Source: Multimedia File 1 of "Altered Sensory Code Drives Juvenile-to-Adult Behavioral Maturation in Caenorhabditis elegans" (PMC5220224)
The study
The authors compare third-larval-stage (L3) juveniles and adults in their behaviour towards food-associated odours, chiefly diacetyl, and record calcium signals from sensory neurons in worms held in microfluidic devices while odour is delivered to and removed from the nose.

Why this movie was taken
It documents a new PDMS device built to trap L3 juveniles for such recordings. It is a single greyscale view, with no fluorescent marker described, of a worm held in the trap and the channels that carry stimulus and buffer. The worm trap channel is 10 µm thick, the stimulus-buffer flow channels 40 µm, and the inlets and outlets 65 µm. The flow is switched between "stimulus on" and "stimulus off" during the clip; which state comes first is not stated. Playback is sped up 30×. The frames seen carry no clock or scale bar. The worm's genotype and the fluids used are not stated for this movie.

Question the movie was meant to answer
How do the fluid streams run through the device and relative to the trapped worm, and what happens to them when the stimulus setting is changed?

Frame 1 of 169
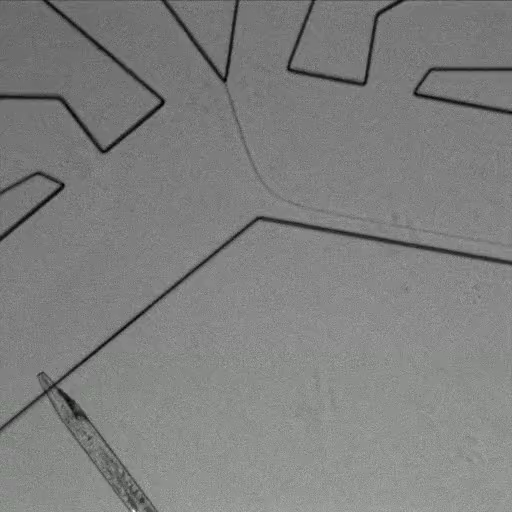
A *C. elegans*, presumably an L3 juvenile, is held in a narrow trap with its front end projecting through the channel wall into the flow. The fit is probably nose-first: the clear, tapered tip contains a fine midline line, and a small dark spot lies on the midline almost four body widths behind it, with coarser granules, probably intestine, further back. The spot is probably the grinder, which sits in the terminal bulb at the posterior end of the pharynx (PMC4232772). At the nose, paired amphid organs hold the endings of chemosensory neurons. From other work, AWA detects diacetyl through the receptor ODR-10; its cilia lie within the amphid sheath, so odour must diffuse a short distance to them. Confining the body keeps those neurons in place for calcium imaging while the fluid outside changes.

In channels this small, flow is laminar, so neighbouring streams mix only by diffusion. Changing the side flows should push their boundary sideways and swap what the nose meets; the experiment tests whether this happens cleanly.

For now, one stream appears to bathe the nose. The boundary, probably visible through a refractive-index difference, leaves the wedge between the two central inlets, bends away from the worm and follows the near wall of the opposite arm. Fluid from the inlet on the worm's side therefore probably fills the worm's arm, with a thin layer spilling into the other. Whether that fluid is odour or buffer cannot be told, and no neural activity is visible.

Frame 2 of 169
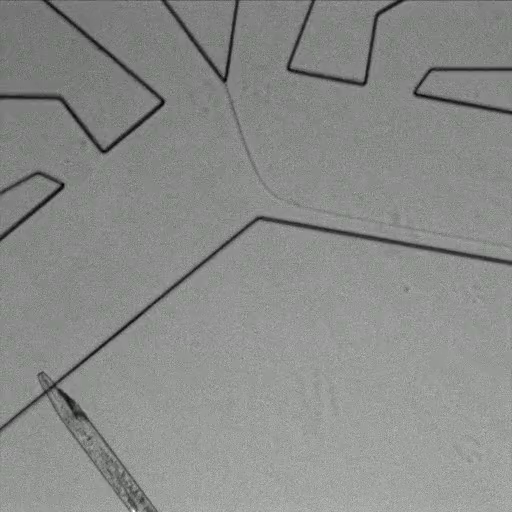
The worm's nose stays in the same stream: the boundary still leaves the wedge between the inlets, turns away from the worm and follows the wall of the opposite arm. Because flow keeps renewing the fluid on both sides, an unmoving boundary means the inlet flows are steady, not that the liquid is still. They are unequal, since the boundary lies well over into the opposite arm. The amphid endings are therefore probably meeting a constant chemical environment, the baseline against which a switch can be judged. The slight brightening covers the solid PDMS as well as the channels, so it is not odour arriving.

The worm's head has neither advanced nor withdrawn. Close confinement, quiescence or a paralytic could each explain this, and two frames cannot separate them.

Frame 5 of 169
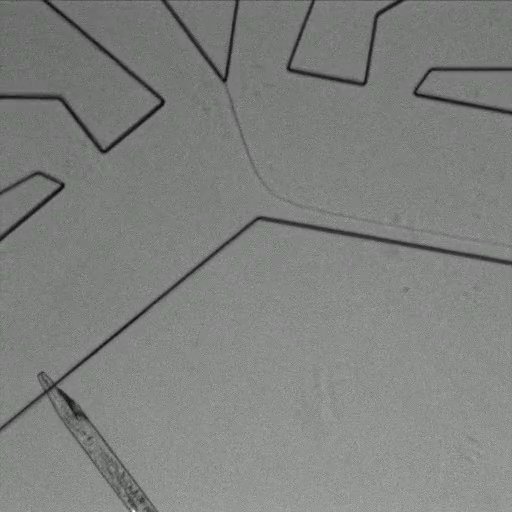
The worm's nose remains in the same stream and no switch has begun. The boundary still leaves the wedge between the inlets and follows the near wall of the opposite arm, with no displacement beyond slight wavering. Its continued sharpness near the wedge adds support for active flow: small solutes in stagnant liquid would spread across the interface and blur it within seconds, whereas moving streams keep replacing the fluid on each side. For the amphid neurons, this probably means a steady chemical input, although AWA's calcium could still change spontaneously or adapt, unseen here. The overall dimming again includes the solid PDMS, so it is a lighting change and not odour arriving.

The worm's head and the visible part of its body hold their position.

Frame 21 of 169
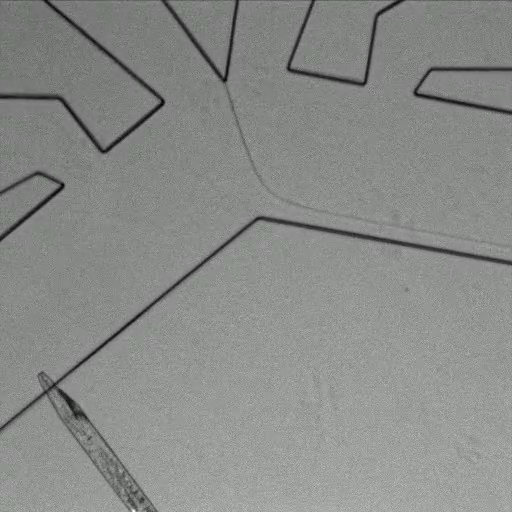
The worm's nose stays in the same stream, with no switch yet. The boundary still bends away from the worm and runs just above the wall of the opposite arm; its slight shifts are too small to bring the other fluid to the nose. At 30× playback, this stretch probably covers many seconds of real time, so the amphid endings have probably had a long, steady exposure. From other work, olfactory neurons such as AWA can desensitize to sustained diacetyl, within about 10 s at micromolar concentration (PMC6894930). If this stream carries odour, exposure before a switch could therefore affect the response to it.

The exposed head tip keeps the same position and angle in every view, and the tissues inside the trapped body are just as still. An active worm often sweeps its nose from side to side within seconds, so this favours close confinement or paralysis over freely moving behaviour, without separating the two.

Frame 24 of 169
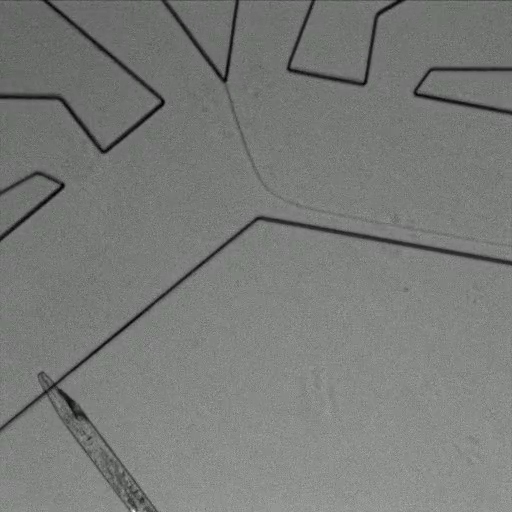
The worm's nose is still bathed by the same stream, and the stimulus setting has had no visible effect yet. The boundary still leaves the wedge between the inlets and turns into the opposite arm. Any small lift off the wall there is within its usual wavering, and would only thicken the layer of worm-side fluid, not bring the other stream closer to the nose. The amphid endings therefore probably still meet constant chemistry. The dimming spans solid PDMS and channels alike, so it is again lighting and not odour arriving.

The worm's head tip and visible body stay put, which extends the baseline without separating confinement from paralysis. If this stream is buffer, AWA would be resting unstimulated before odour onset and not adapting.

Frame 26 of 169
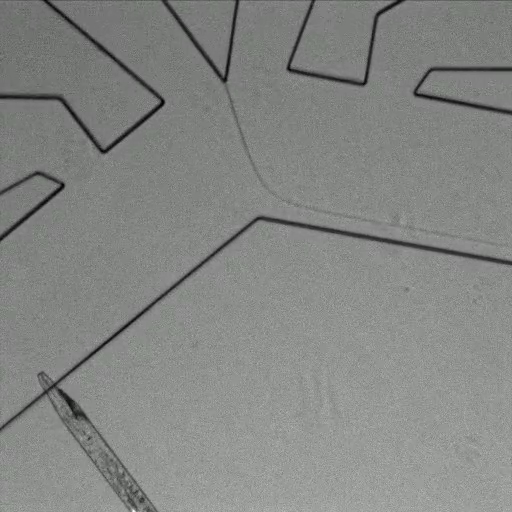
The worm's nose remains in the same stream and the flow has not switched, so the amphid endings probably still meet unchanged chemistry. The boundary keeps its course from the wedge into the opposite arm, with shifts no larger than its usual wavering, and the worm's head and visible body stay put. The brightening spans PDMS and channels alike, so it is lighting and not odour arriving.

The boundary is crisp near the wedge but several times fainter along the opposite arm. Solutes diffusing between the streams as they travel side by side would probably soften it this way, though a tilt of the interface through the channel depth could also contribute. Either way, this fading lies in the arm leading away from the worm, so any mixing there is probably carried away from the nose and should not reach the sensory neurons.

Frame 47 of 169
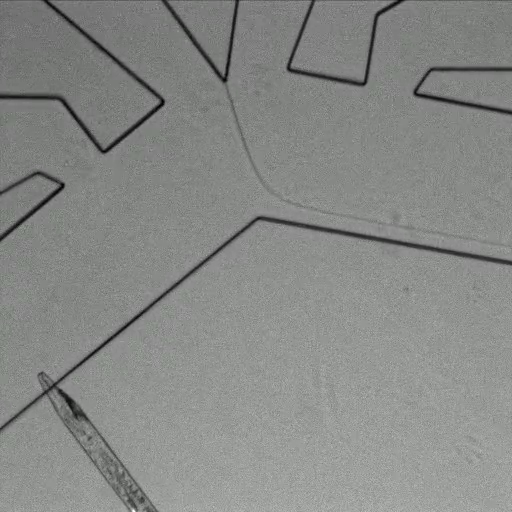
The worm's nose remains in the same stream and the stimulus setting has still not visibly switched. The boundary keeps its path from the wedge into the opposite arm throughout, varying no more than it did before. The amphid endings have therefore probably had a long, constant exposure, and the laminar arrangement is proving stable. The worm's exposed tip and the tissues inside the trap also hold still, which again does not separate confinement from paralysis.

Fine texture starts one to two body widths behind the tip, in front of the probable grinder, so it is more likely pharynx and surrounding head tissue than intestine. From other work, the pharynx grows from about 60 µm at hatching to about 130 µm in the young adult (PMC4856095), so a terminal bulb almost four body widths back is reasonable for an L3 and supports the nose-first reading, although no marker confirms it. The dark wedge beside the head is unchanged, and could be the trap's edge or a gap between worm and wall rather than tissue.

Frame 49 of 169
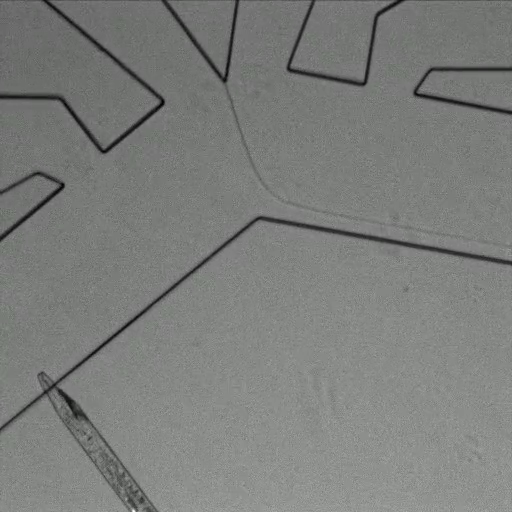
The worm's nose stays in the same stream and the stimulus setting has not visibly switched, so the amphid endings probably still meet unchanged chemistry. The boundary bends slightly closer to the corner where the two arms part, but this is no more than its usual wavering, and the dimming again includes the solid PDMS. The worm's exposed tip and visible body keep their position.

That corner probably marks where the flow divides. While the boundary passes on the far side of it, a thin layer of worm-side fluid is carried into the opposite arm and the worm's own arm receives only the one stream. This layer probably acts as a safety margin: small fluctuations change its thickness without exposing the nose to the other fluid. For the sensory neurons to meet that fluid, the boundary would have to cross to the worm's side of the corner, which has not happened.

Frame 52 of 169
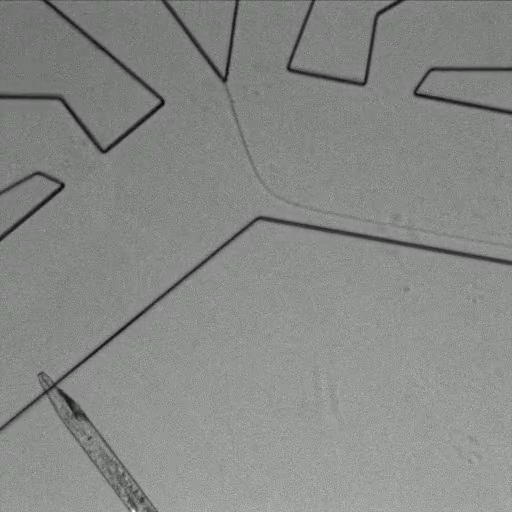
The worm's nose remains in the same stream and the stimulus setting has not visibly switched, so the amphid endings probably still meet unchanged chemistry. The boundary keeps to the far side of the corner where the arms part, varying no more than before, and the slight brightening again includes the solid PDMS, so it is not odour arriving.

The worm's exposed tip and visible body hold their position. From other work, feeding worms pump the pharynx several times a second, too fast to follow stroke by stroke in a clip sped up 30×. Pumping should still make the grinder land in different positions from frame to frame, yet the probable grinder neither shifts nor flickers more than the background does. This gives mild evidence that the worm is not pumping, as in a quiescent or paralysed animal, though small strokes could be missed. Sensory neurons could still be active without any sign here.

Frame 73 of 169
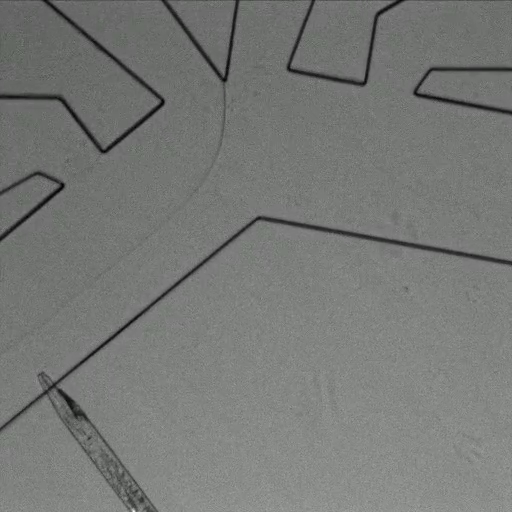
The worm's nose has been switched into the other fluid. The boundary holds its old path through frame 70, is lost except for a stub at the wedge in frame 71, and by frame 72 lies past the corner, bending into the worm's own arm beyond the nose. Fluid from the opposite central inlet therefore lies along the worm's wall, in a layer clearly thicker than the exposed tip. A changed balance of inlet flows probably caused this. The brief loss suggests that the interface was smeared or moving while it crossed; the sharp boundary that followed suggests that fresh flow quickly rebuilt it.

The amphid endings have therefore probably met a chemical step completed within two frames, blurred slightly by diffusion through the amphid pore. At 30× playback, neighbouring frames are probably about a second or more apart, so the real rise time remains uncertain. From other work, diacetyl onset raises calcium in AWA (PMC6894930), whereas AWC often responds when its odours are removed. Which direction applies here is unknown, since neither fluid is identified.

The worm's exposed tip and the tissues in the trap have not clearly moved by this frame. This stillness does not show whether the worm sensed the change.

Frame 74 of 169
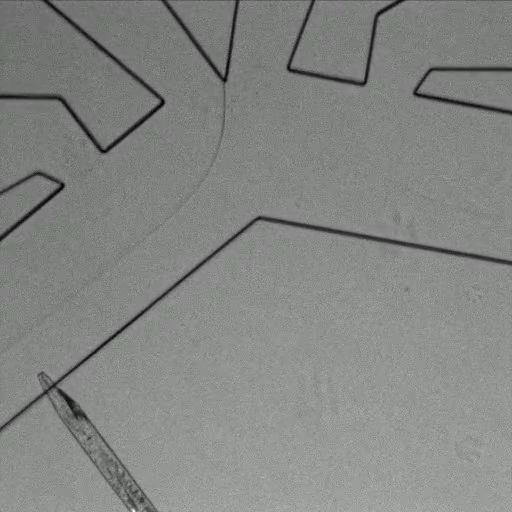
The worm's nose stays in the newly arrived stream, and the flow paths near it have settled. The boundary holds its bend into the worm's arm, with no clear overshoot or return toward the old path. The amphid endings are therefore probably past the chemical step and into steady exposure, when, from other work, calcium responses in olfactory neurons may still be rising or adapting. No such signal is visible here. The slight brightening includes the PDMS, so it is a lighting change.

A first, faint trace of a second boundary appears in the opposite arm. This means the fluid there is still changing, and another stream, optically different from the central one, is probably arriving.

The fading, probably more diffuse part of the first boundary now passes the worm instead of leading away from it. The layer between it and the wall is roughly three times as deep as the exposed tip reaches, so the nose probably still meets mostly unmixed fluid.

The worm's head tip and visible body show no clear movement.

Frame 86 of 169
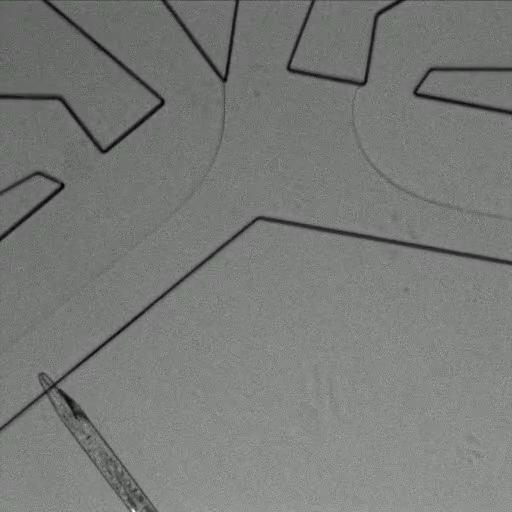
The worm's trapped tissues have begun to creep toward the nose. The probable grinder, motionless before the switch, has moved forward by about 7% of a body width since the fluid changed, and tissue in front of and behind it advances too, while the trap walls stay fixed. The nose does not advance with them; its blunt end is becoming rounder. From other work, even sedated worms in such traps can move when stimulated (PMC9958070), so a slow muscle contraction is possible. A push from changed fluid pressure, or water loss if the new fluid is more concentrated, could also explain it. The timing ties the creep to the switch, but not to odour.

The nose stays in the newly arrived stream, while a side inlet beyond the opposite central inlet is now seen feeding the opposite arm. The second boundary appears first in that arm, then becomes visible back to the corner of the block between those inlets, sharpening on a fixed path. The central stream therefore divides, with one part passing the worm and the rest leaving on the far side. This side flow probably pushes the central stream toward the nose, making it a likely driver of the switch. The first boundary holds still meanwhile, so the flow balance was probably already set; older liquid clearing from the side channel could explain the growing contrast.

Exposure of the amphid endings probably stays steady, and neural activity remains unseen.

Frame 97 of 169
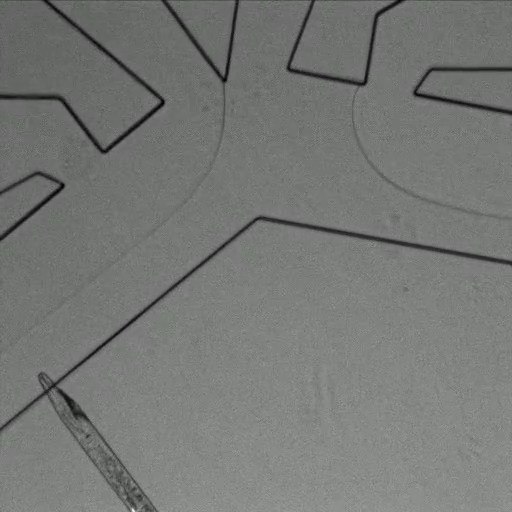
The worm's tissues keep creeping toward the nose: the probable grinder is now about 13% of a body width ahead of its original place, and the exposed tip is turning darker and rounder. Because the very end of the nose does not advance, the head is probably being shortened and crowded, whether by its own muscles, by a push along the trap or by water loss.

The nose remains in the second stream, with no return toward the first state. Both boundaries keep their paths, one passing well beyond the nose and the other leading into the opposite arm. The second is now close to its full contrast, so older liquid has probably almost finished clearing from the side channel. The amphid endings therefore probably meet constant chemistry, long after the step itself. From other work, AWA calcium can desensitize within about 10 s of micromolar diacetyl (PMC6894930), but nothing here reports it.

The stream at the nose has a visible boundary on each side, so it probably differs optically from both neighbours. In related olfactory chips, the side streams are often buffer. If that holds here and the worm-side central stream is also buffer, the nose is now in the stimulus. This is only a guess, since a dye or other solute could produce the same contrast.

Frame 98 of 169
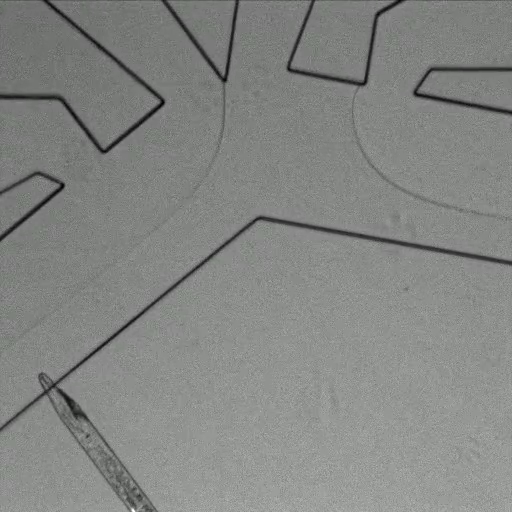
The worm's nose stays in the second stream, and the amphid endings probably still meet unchanged chemistry. Both boundaries keep their paths, with shifts no larger than their usual wavering, and the brightening again includes the solid PDMS, so it does not mark a new fluid arriving. One frame is too short to resolve the slow forward creep of the worm's tissues.

The worm-side half of the device has a matching side inlet, yet no boundary leaves the corner of its block as one does on the opposite side. Either that inlet is not flowing, or its fluid matches the neighbouring central stream optically. The second reading would fit the earlier guess that the worm-side central stream is buffer and the nose is now in stimulus, but the first fits the frames equally well, so the missing boundary does not settle which fluid the sensory neurons are meeting.

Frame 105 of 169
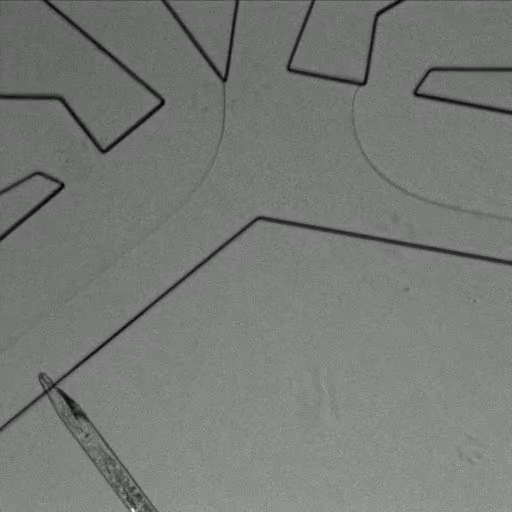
The worm's tissues continue to slide toward the nose, and the probable grinder is now almost a fifth of a body width ahead of where it began. The exposed tip darkens further without advancing, which fits tissue crowding into the front of the head.

The nose stays in the second stream, so the amphid endings probably still meet steady chemistry. Both boundaries hold their paths, and the dimming spans PDMS and channels alike, so it does not mark new fluid arriving. Neural activity remains unseen.

Along the worm's arm, the first boundary runs nearly parallel to the wall, so the fluid layer keeps about the same thickness as it approaches the nose. This layer is roughly two and a half worm widths deep, about three times the reach of the exposed tip, and probably several tens of micrometres. A small odour molecule would need on the order of a second or more to diffuse across it. If the stream passes the trap faster than that, which the movie cannot show, flow would carry most mixing past the worm before it reached the sensory cilia.

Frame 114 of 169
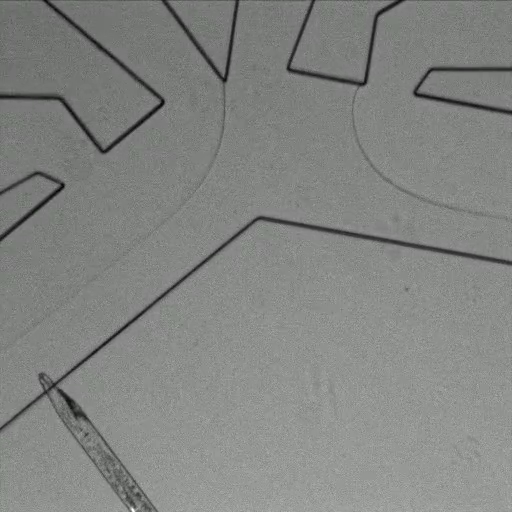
The worm's tissues are still creeping forward at a steady rate, with the probable grinder now over a fifth of a body width ahead of its starting place, although the nose stays in the second stream. Both boundaries keep their paths from frame 105 onward, and the brightness flicker again includes the solid PDMS, so no new fluid is arriving.

The second flow state is proving as stable as the first, which matters for interpreting recordings. From other work, AWA calcium can decline during sustained odour (PMC6894930). With the stream this steady at the nose, such a decline could more reasonably be assigned to adaptation in the neuron than to a drifting stimulus, although the concentration itself is not visible here. The creep is a separate caution: neurons in the head could slide out of a fixed measuring region or out of focus, and the lost signal would then look like adaptation unless each cell were tracked.

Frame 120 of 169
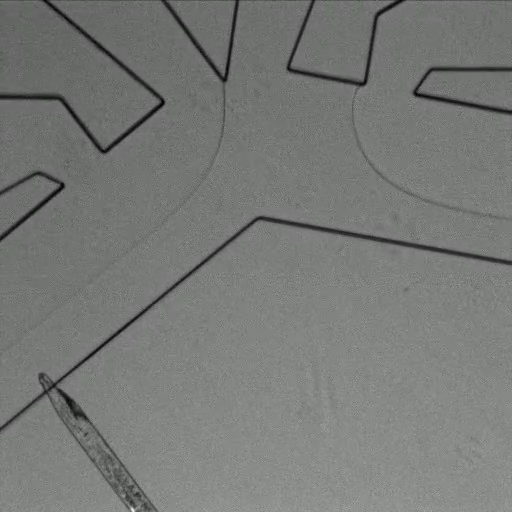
The worm's internal tissues have now slid about a quarter of a body width toward the nose, and the exposed tip is clearly darker and rounder than before the switch. Its end has drawn back by about a twentieth of the exposed length, not moved forward, so the head is shortening toward the trap mouth from both sides. The nose stays in the second stream, both boundaries keep their paths within their usual wavering, and the dimming again includes the solid PDMS, so the amphid endings probably still meet steady chemistry.

This deformation bears on touch. From other work, the nose carries mechanosensory neurons such as ASH, FLP and OLQ, and ASH responds to repellent chemicals as well, so a change in flow force or compression of the head could excite neurons without any odour. The tip has kept the same angle in both flow states, so any sideways force was too small to bend it visibly. Switching between two odourless fluids would separate a response to flow or compression from a response to odour.

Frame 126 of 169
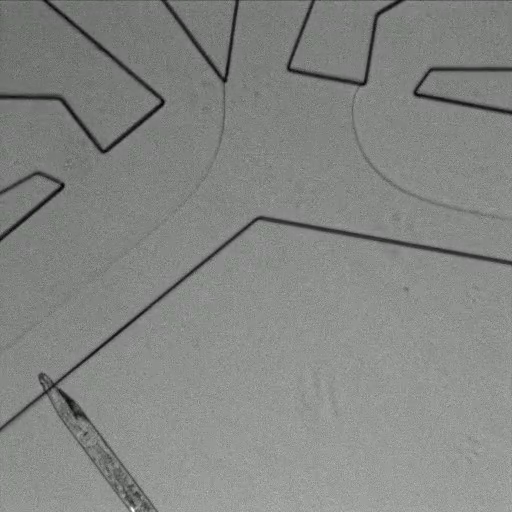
The worm's tissues keep sliding toward the nose, now by almost a third of a body width, while the nose stays in the second stream with no sign of a switch back. Both boundaries keep their paths within their usual wavering, and the brightening again includes the solid PDMS, so the amphid endings probably still meet steady chemistry.

Channel depth could soften the chemical step. The worm lies in a trap 10 µm thick that opens into a 40 µm flow channel, so if the two share a floor, as is usual in such chips, its nose sits in the lowest quarter, where flow is slower. Neighbouring streams there have longer to mix, and fluid exchange at a switch would lag behind mid-depth. The amphid neurons could therefore meet a slightly softer step than the boundary's swing suggested. With the boundary still about three tip-lengths from the wall, steady exposure should be little affected.

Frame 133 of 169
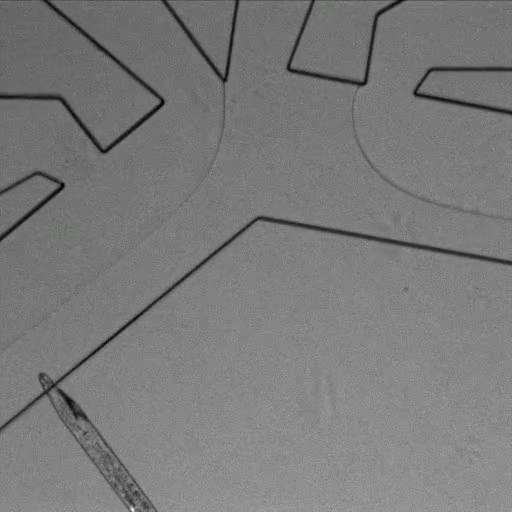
The worm's tissues have crept forward by about a third of a body width, and the tip remains dark and rounded. The nose stays in the second stream with no sign of a switch back, so the amphid endings probably still meet steady chemistry. Both boundaries keep their paths within their usual wavering, and the dimming again includes the solid PDMS.

The long, unchanged exposure matters because the fluid at the cilia has probably had ample time to equilibrate through the amphid pore, so any remaining change in neural activity would more likely arise in the worm than from odour still arriving. One reservation is the device material: from other work, PDMS can absorb small volatile molecules and release them later. If odour is used here, the nose, which lies close to the wall, could meet traces that the boundary does not show. Diacetyl dissolves well in water and the flow keeps renewing the fluid, so this effect is probably small, and nothing in the frames tests it.

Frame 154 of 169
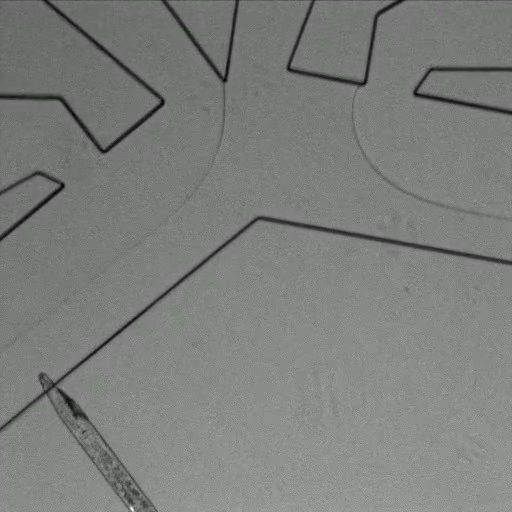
The worm's tissues are still sliding toward the nose, now by about two fifths of a body width, with no sign of return. The dark wedge beside the head has kept its shape and place while tissue slid past it, so it is probably part of the trap or a gap beside the worm. The nose stays in the second stream and both boundaries keep their paths, so the amphid endings probably still meet steady chemistry.

The second state has now lasted more frames than the first, so neither looks like a brief transient. So far the worm has had only one visible chemical step, in one direction. That limits what the device has shown: a neuron can respond to odour arriving, to odour leaving, or to both, and from other work AWA and AWC differ in this way. Separating such responses needs the boundary to cross back over the nose as cleanly as it came. A return switch would also show whether the creep reverses with the fluid. If this stream carries odour, its removal has not yet been shown; if it is buffer, the missing step is odour onset.

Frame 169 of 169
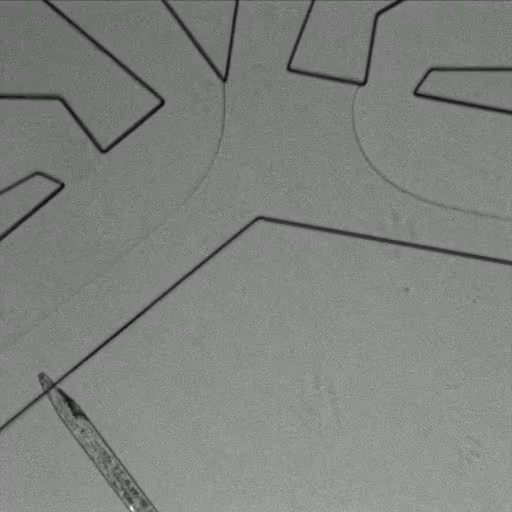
The worm's nose ends the clip still in the second stream, and the amphid endings probably still meet steady chemistry. Both boundaries keep their paths within their usual wavering, so no return switch was seen. The worm's tissues have continued to creep forward: the probable grinder now lies almost half a body width ahead of its place before the switch, and the distance from nose to grinder is about 13% shorter.

Across the movie, the boundary crossed the nose once, between two stable states, which supports the device's basic purpose of changing the fluid at the sensory endings. The worm did not stay put internally. It was still in the first state, then shortened and crowded the front of its head throughout the second, probably over at least a minute and a half of real time. Slow, lasting muscle contraction, a pressure difference along the trap and water loss to a more concentrated fluid all remain possible; the long, almost steady creep fits a sustained force better than a brief withdrawal. With one worm and one switch, even the link to the fluid change is suggestive.

Which state carries odour, how the reverse switch behaves and whether any neuron responded remain unknown.

